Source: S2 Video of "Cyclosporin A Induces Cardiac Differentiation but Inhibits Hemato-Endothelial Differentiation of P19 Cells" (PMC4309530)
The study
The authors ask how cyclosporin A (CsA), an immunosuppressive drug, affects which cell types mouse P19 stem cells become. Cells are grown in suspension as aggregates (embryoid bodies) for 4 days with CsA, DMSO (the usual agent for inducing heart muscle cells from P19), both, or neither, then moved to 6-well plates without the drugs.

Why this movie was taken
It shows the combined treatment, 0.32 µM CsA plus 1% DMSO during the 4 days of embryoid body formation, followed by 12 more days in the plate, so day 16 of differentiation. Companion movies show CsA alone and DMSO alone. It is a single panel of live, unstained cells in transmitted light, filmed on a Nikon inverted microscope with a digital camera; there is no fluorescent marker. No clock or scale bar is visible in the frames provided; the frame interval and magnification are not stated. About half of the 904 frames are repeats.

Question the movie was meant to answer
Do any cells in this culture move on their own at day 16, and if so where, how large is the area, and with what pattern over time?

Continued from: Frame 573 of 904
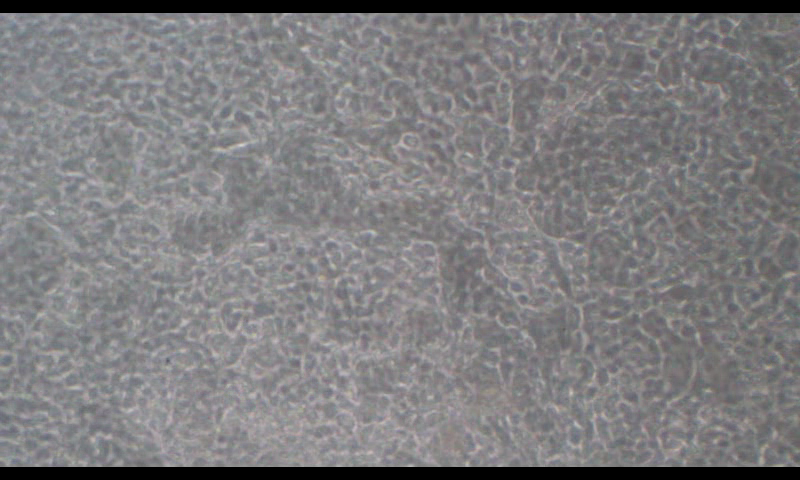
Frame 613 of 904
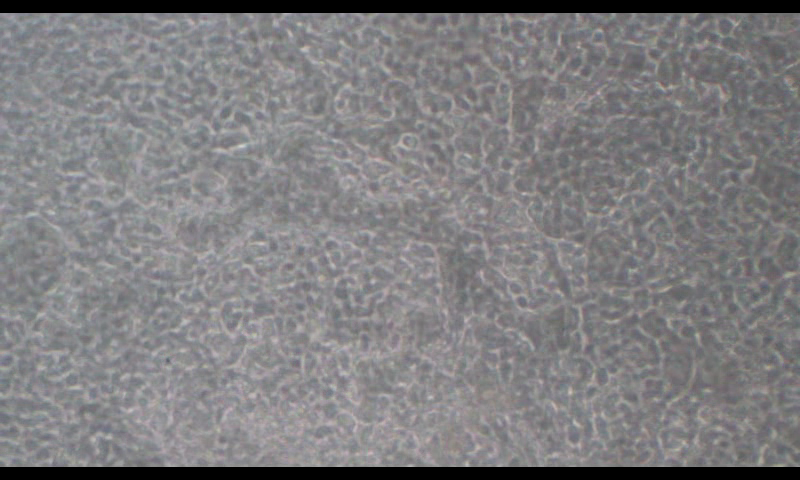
The strand skips one cycle, then beats near frames 593–595 and again at 613. The outer patch contracts near 579 with no response from the strand, so the run of even beats ends just after the delay between them reached its longest. At the next beats, near 595 and 613, the two move almost together. A delay that grows, a missed beat, and a reset to short delay are the features of progressive conduction block, as in Wenckebach rhythm. It remains a guess here, because excitation is not visible and a slower strand pacemaker could drift and reset in the same way.

The dark lobe pales and shrinks at each strand beat, the second patch narrows, and the pouch-like group beside it shifts. At 593 and 611, with shortening under way, the strand's end beyond the second patch is again ahead of the lobe.

The far thick area beats near 587, while the strand rests, and near 601, after it. The outermost patch moves near 577. At 613 the strand and outer patch are shortened while the far area is still relaxed, so the far area is not being carried along by the strand.

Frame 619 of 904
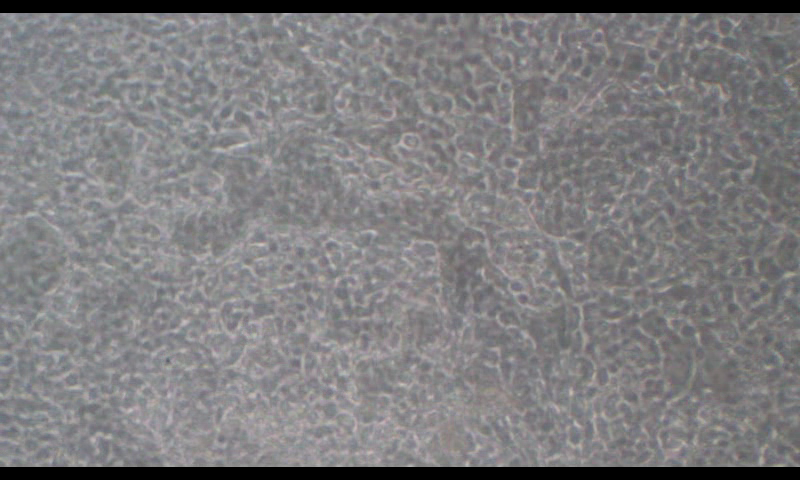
The strand relaxes from its contraction at 613, and the far thick area contracts as it does so. By frame 615 the dark lobe has already regained most of its breadth and contrast, and by 617 it is close to rest, its border with the polygonal cells sharp again. The second patch widens over the same frames, and the outer patch, which shortened with the strand, lets go at a similar pace.

The far area is still relaxed at 617. By 619 it has shortened fully, its rounded cell outlines drawn inward, about six frames after the strand. The beat therefore passes through the field in sequence, and one group is at peak contraction when the other has finished. Slow or roundabout conduction from strand to far area would produce this order; so would a far-area pacemaker that the strand's activity nudges. Pulling would not, because the strand is no longer shortened.

A fast early return with a slower finish is what cardiomyocytes show as calcium is cleared and cross-bridges release, with stretched neighbours probably adding recoil. Neither calcium nor force is visible here.

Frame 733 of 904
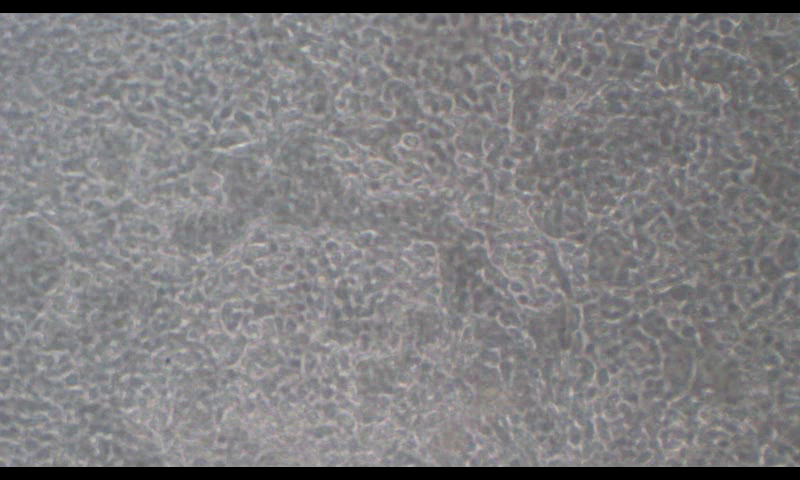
The strand beats four times in this stretch, near frames 635, 675, 699 and 717, so it stays active, with one pause of about 40 frames and otherwise gaps of about 18–24. The dark lobe narrows and recovers each time and is at rest at the end.

The outer patch beats near 633, 653, 673, 693, 715 and 733. The strand responds 1–5 frames after most of these but not to the one near 653. At 733 the outer patch is shortened with the strand still relaxed. The outer patch is thus the steadiest group in view, and the strand's gaps are close to one or two of its cycles, as expected if the strand passes some impulses and drops others.

The far thick area beats near 639, 675, 689, 703 and 721. Most of these come with the strand or a few frames after it, but the one near 689 comes alone, and its rest of about 36 frames between 639 and 675 is its longest. It paused together with the strand for once, which suggests that the strand's beats help to time it even though it can fire without them. The outermost patch moves near 631, 659 and 695, on a slower schedule.

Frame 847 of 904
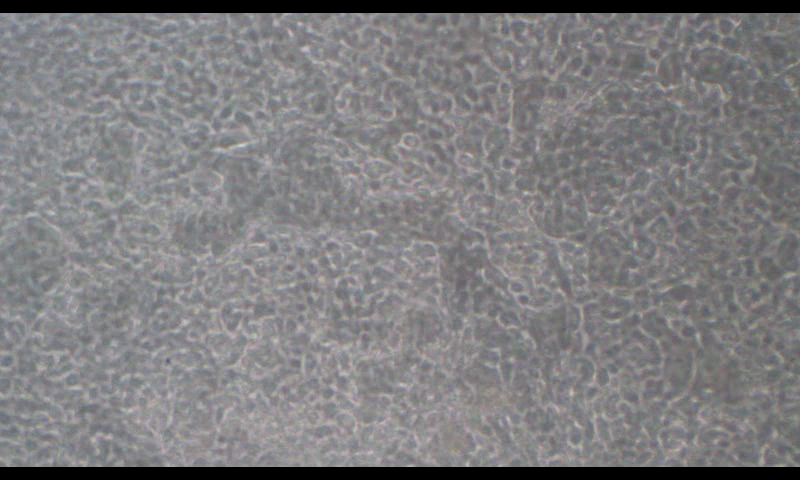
The strand first pauses for about 54 frames, one of its two longest rests, and then beats four times, near frames 771, 795, 815 and 833. During the pause the outer patch beats near 733 and 751 without it, so two impulses in a row go unanswered. From 769 on, the outer patch beats near 769, 791, 811 and 829, and the strand follows every one by about 2–5 frames. The dark lobe and second patch shorten and recover fully each time.

The strand therefore alternates between following and silence, with no sign of weakening. If it were tiring as a muscle, its contractions would be expected to shrink before they stopped; here they return at full size. Missing excitation is the more likely cause, from block or from a pacemaker in the strand that fails to reach threshold.

The far thick area beats near 755, 773, 793, 809, 821 and 839. It follows the strand on some cycles, goes just ahead of it near 793 and 809, and acts alone near 755. Its order relative to the strand is not fixed, so it is probably a second pacemaking group, loosely coupled to the strand. The outermost patch moves near 773 and 829.

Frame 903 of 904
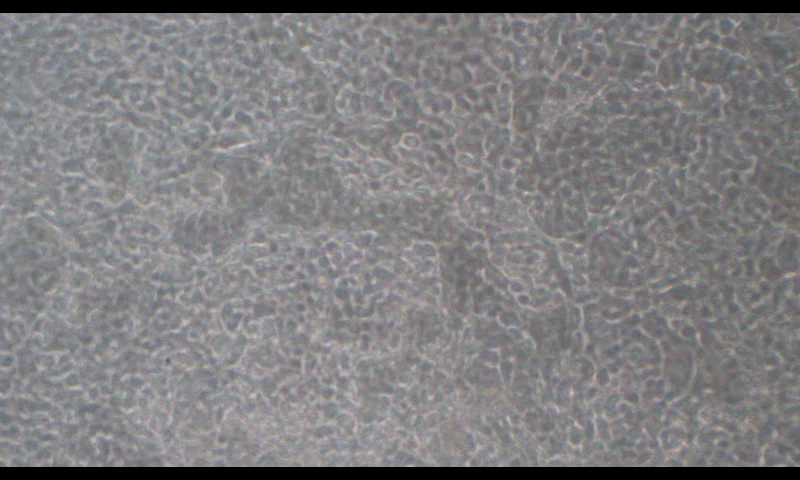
The strand beats twice more, near frames 871 and 893, both at full size, and is relaxed when the movie ends, so its cardiomyocytes stay active throughout. The outer patch beats near 851, without the strand, then near 871 and 891 with or just before it. The far thick area beats near 865 on its own and near 879 and 897 after the strand, and the outermost patch near 885.

Overall, some day-16 cells do move on their own, in at least four groups. The outer patch and the far thick area each beat about 46 times, roughly every 20 frames; the strand beats 33 times, in runs separated by pauses; the outermost patch beats about 15 times. Every strand beat falls near a beat of the outer patch, yet some 13 outer beats go unanswered. Several pacemaking groups, tightly connected within themselves and weakly connected to each other, explain this best.

Still, the frames identify no cell by marker, give no beats per minute, and cannot show junctions or voltage. This movie alone cannot show what CsA added to DMSO.

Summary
By day 16 this P19 culture contains several groups of cells that contract on their own, most likely cardiomyocytes. A thick strand, made of the dark lobe, the second patch and the band between them, shortens abruptly and returns to the same outline 33 times. Its beats come in runs, near frames 13, 31; 75, 95; 131, 153, 177; 209, 227, 251; 293, 309, 333; 389, 401, 425; 473, 493, 517, 539, 561; 595, 613, 635; 675, 699, 717; 771, 795, 815, 833; 871, 893. Gaps within runs are mostly 16–24 frames, and pauses between them last about 32–56. A small outer patch, across the bright elongated edge from the strand, beats about 46 times, every 14–22 frames. The far thick area at the strand's other end beats 46 times, often 2–6 frames after the strand but also alone, as at 281, 357 and 379. A fourth, outermost patch beats about 15 times. Relaxation is mostly complete within four frames. In cardiomyocytes, pacemaker-like cells trigger calcium release and shortening, gap junctions spread the excitation, and calcium removal permits relaxation. That mechanism probably operates here, but neither voltage nor calcium is visible. Resting outlines persist to the end, so the tissue neither crept nor stayed shortened.

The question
Yes, some cells move on their own, and the movie answers most of the question. They lie in thick patches: the strand, the outer patch, the far thick area and the outermost patch. Movement reaches roughly two fifths of the field, about three quarters of it with the strand, but this includes neighbours pulled passively, and without a scale it cannot be given in micrometres. The polygonal sheet between the patches mostly stays still. The pattern is brief, repeated shortening with longer rests. The outer patch is nearly regular, the strand is grouped with pauses, and the far area is regular on average but variable from beat to beat. The groups are not simultaneous: at 357 the far area contracts with the strand at rest, and at 619 it contracts as the strand has just relaxed. The unknown frame interval prevents a rate in beats per minute. In the companion movies, the CsA field shows two small clusters covering about 1% of it, and the DMSO field a main network covering about a quarter, beating roughly every 22 frames. One field each, perhaps chosen for beating, cannot measure CsA's contribution.

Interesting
First, every strand beat starts between about 2 frames before and 6 frames after an outer-patch beat, yet about 13 of the 46 outer beats get no response. In several runs the delay grows before the missed beat, as near 211–267 and 473–579, which resembles Wenckebach block. I am confident of the timing, but only moderately of coupling and less of block: a slower strand pacemaker, or a shared source outside the field, could do the same. Voltage or calcium mapping, then pacing the outer patch, would test it.

Second, whenever a strand beat is caught part-way, the end beyond the second patch is ahead of the lobe, by less than one sampled step. The strand's own beat may therefore begin there, away from the outer patch, which argues against a simple direct path between them. Confidence is moderate, because different contraction speeds could mimic it. Fast calcium mapping with blebbistatin, which stops force while leaving excitation, would test it.

Third, the far thick area beats alone without exciting a resting strand, so the link between them is weak or favours one direction. Non-muscle cells between groups might be responsible: cardiomyocytes joined through fibroblasts conduct slowly and sometimes lose synchrony in other cultures (PMC3123623). This is a guess here. Troponin T and connexin 43 staining of the gaps between patches would test it.

The close pair at 389 and 401 is weaker evidence of an extra beat, because the other groups' intervals also shorten there, as lost camera frames would cause.

